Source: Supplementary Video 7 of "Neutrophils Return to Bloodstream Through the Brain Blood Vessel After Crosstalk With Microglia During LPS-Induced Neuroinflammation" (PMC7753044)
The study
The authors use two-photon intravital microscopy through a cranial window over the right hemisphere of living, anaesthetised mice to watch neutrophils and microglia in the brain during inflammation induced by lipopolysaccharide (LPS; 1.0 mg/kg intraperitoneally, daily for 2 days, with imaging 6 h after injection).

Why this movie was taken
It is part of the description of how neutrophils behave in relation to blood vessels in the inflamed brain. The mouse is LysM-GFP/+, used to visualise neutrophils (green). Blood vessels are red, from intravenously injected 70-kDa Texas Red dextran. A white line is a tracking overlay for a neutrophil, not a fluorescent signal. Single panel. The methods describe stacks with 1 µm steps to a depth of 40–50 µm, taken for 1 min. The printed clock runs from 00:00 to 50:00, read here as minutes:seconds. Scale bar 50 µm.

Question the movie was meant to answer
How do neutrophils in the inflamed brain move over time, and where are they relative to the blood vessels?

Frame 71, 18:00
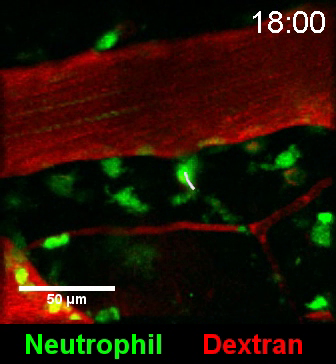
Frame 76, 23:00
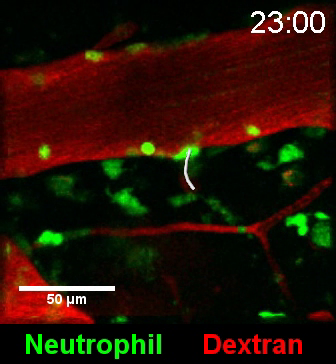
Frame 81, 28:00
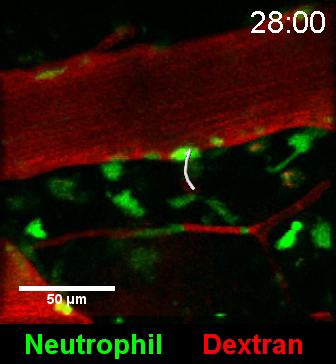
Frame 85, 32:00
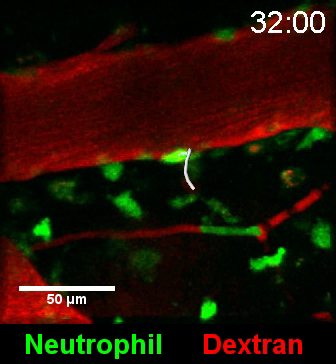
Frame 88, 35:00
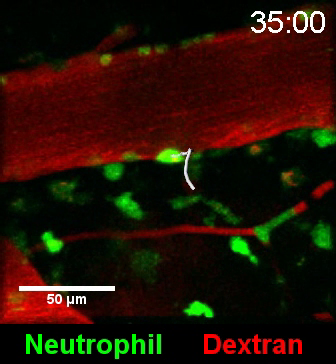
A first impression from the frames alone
A neutrophil approaches the broad vessel and then crawls along its wall: reverse entry or drainage through a side branch. Seen: the cell is a blur at 14:00-15:00, sharp at 17:00, at the vessel edge by 20:00, and then creeps about 40 µm along the wall to 50:00 while neighbours turn over within a minute or two. Known: reverse transendothelial migration has been described for neutrophils in other settings. Inference: arrival from tissue followed by sustained crawling is what re-entry would look like. However, faint dextran marks a short branch along the same route, so the cell may never have left the blood. The switch from fast approach to slow crawl happens at the vessel edge and could mark the moment of entry or of arrival at a junction.

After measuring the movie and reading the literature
Neutrophil nears brain vessel, crawls; re-entry unproven
In an inflamed mouse brain, one white blood cell climbs over or beside a faint side vessel to a large vessel and crawls about 39 µm along its edge, but a flattened movie cannot show whether it re-entered the blood.

What cannot be settled comes first. Which side of the vessel wall this neutrophil is on needs cross-sections of the original stacks; only flattened video exists, and no complete entry is seen (0 of 1 cell).

The event itself is real. After removing a frozen 17:00 image, one neutrophil appears as a blur at the foot of a faint red branch at 14:00-15:00, sharpens, moves over the branch to the margin of the broad vessel by 20:00, nearly stalls for about ten minutes, and creeps 39 µm along the wall by 50:00. Green signal along the same wall changes almost completely from minute to minute.

The first reader was right that a dextran-filled branch lies on the route. The paper uses this movie as part of its evidence for return to the blood, yet Figure 4A is shown at a contrast where the branch is barely visible, with a grey track drawn inside the large vessel, off the cell.

Was the cell inside the branch? Neutrophils plugging a nearby capillary leave 7-13% of its dextran in the clearest case; a tissue neutrophil crossing it leaves 68-86%. The tracked cell leaves 72-87% in four of four frames. A simulated plug in this dim branch would leave 11-33%. The cell also begins off the branch foot and overhangs its dextran-free side. This favours an approach outside the branch.

Two measurements pull the other way. At 17:00-18:00 red fell to 73-77%, below the range without a cell, so some displacement is possible, although the uncovered branch dimmed to 49% at 17:00. A second neutrophil reached 32% at 49:00, but the uncovered branch was then at 29%. A rising tube could also show dextran above or below a true plug.

Was there re-entry? After about 36:00 the cell's centre moves 3-4 µm inside the red edge and it speeds up. But edge shape could do this, and brief green cells over the lumen do not reduce its red either (median 1.02, 114 blobs), so the test is blind there. The cell is still at the wall at 50:00, and at 52:00 in the figure.

Video 8 shows another tracked approach, Video 2 the opposite. Re-entry has been shown with wall labels and cross-sections in muscle venules (PMC4504024), and slow luminal crawling in pial venules is known (PMC9128835).

The event is therefore the paper's own. What remains new is a caution about one cell: this movie supports approach and wall crawling, and leaves re-entry undecided. Sections at 14:00-20:00 and 34:00-40:00 would decide.

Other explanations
1. Passage inside the side branch, then luminal crawling, about 27%. For: track and branch coincide in plan; cell about as wide as the branch; rises from depth; slow luminal crawling in pial venules is known (PMC9128835). Against: no plug-like dextran loss in 4 of 4 frames; first seen off the foot; overhangs one side; little other green in the branch. Flow direction was not measured, so "drainage" is untested.
2. True re-entry into the broad vessel, perhaps 36:00-38:00, about 15%. For: inward shift of 3-4 µm and faster movement. Against: edge shape at the junction and the brighter margin give the same readout; luminal controls are blind; cell still at the wall at 50:00. It could follow the best explanation rather than oppose it, but probabilities here are for the stated outcome.
3. Tracking error or unrelated overlapping cells, below 5%: continuous minute by minute.

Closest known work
PMC7753044 (opened, source): same cell, offered as part of the rTEM evidence; I found no mention of the side branch.
PMC4504024 (opened, passages): nearest independent result. Cremaster venules with labelled endothelium and transverse sections; a sub-endothelial neutrophil re-enters the lumen and returns to the circulation. Same proposed behaviour; differs in organ and in showing entry.
PMC9128835 (opened, passages): leukocytes crawl for tens of minutes along the luminal side of pial venules; matches the crawl, no tissue origin.
PMC9190083 (opened, passages): mentions rTEM only in general. PMC5854356 (opened, passages): search for reverse-migration words returned nothing relevant.
PMC8284598, PMC7190919 (abstracts only): rTEM with age or leakage.
Left as new: only the caution that this cell's route overlies a dextran-filled branch, with the control measurements.

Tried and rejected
Dextran loss as a test on the broad vessel: blind, since brief cells over the lumen give about 1. Lasting branch dimming as occlusion: rejected, red stayed low after the cell left. The second cell's 0.32 as evidence of displacement: rejected, the cell-free branch was 0.29 in that frame. Green area in the branch at 20:00-38:00 is white-track contamination, not cells. First segmentation script failed and was redone. The simulation copies JPEG colour subsampling, not the original WMV codec.

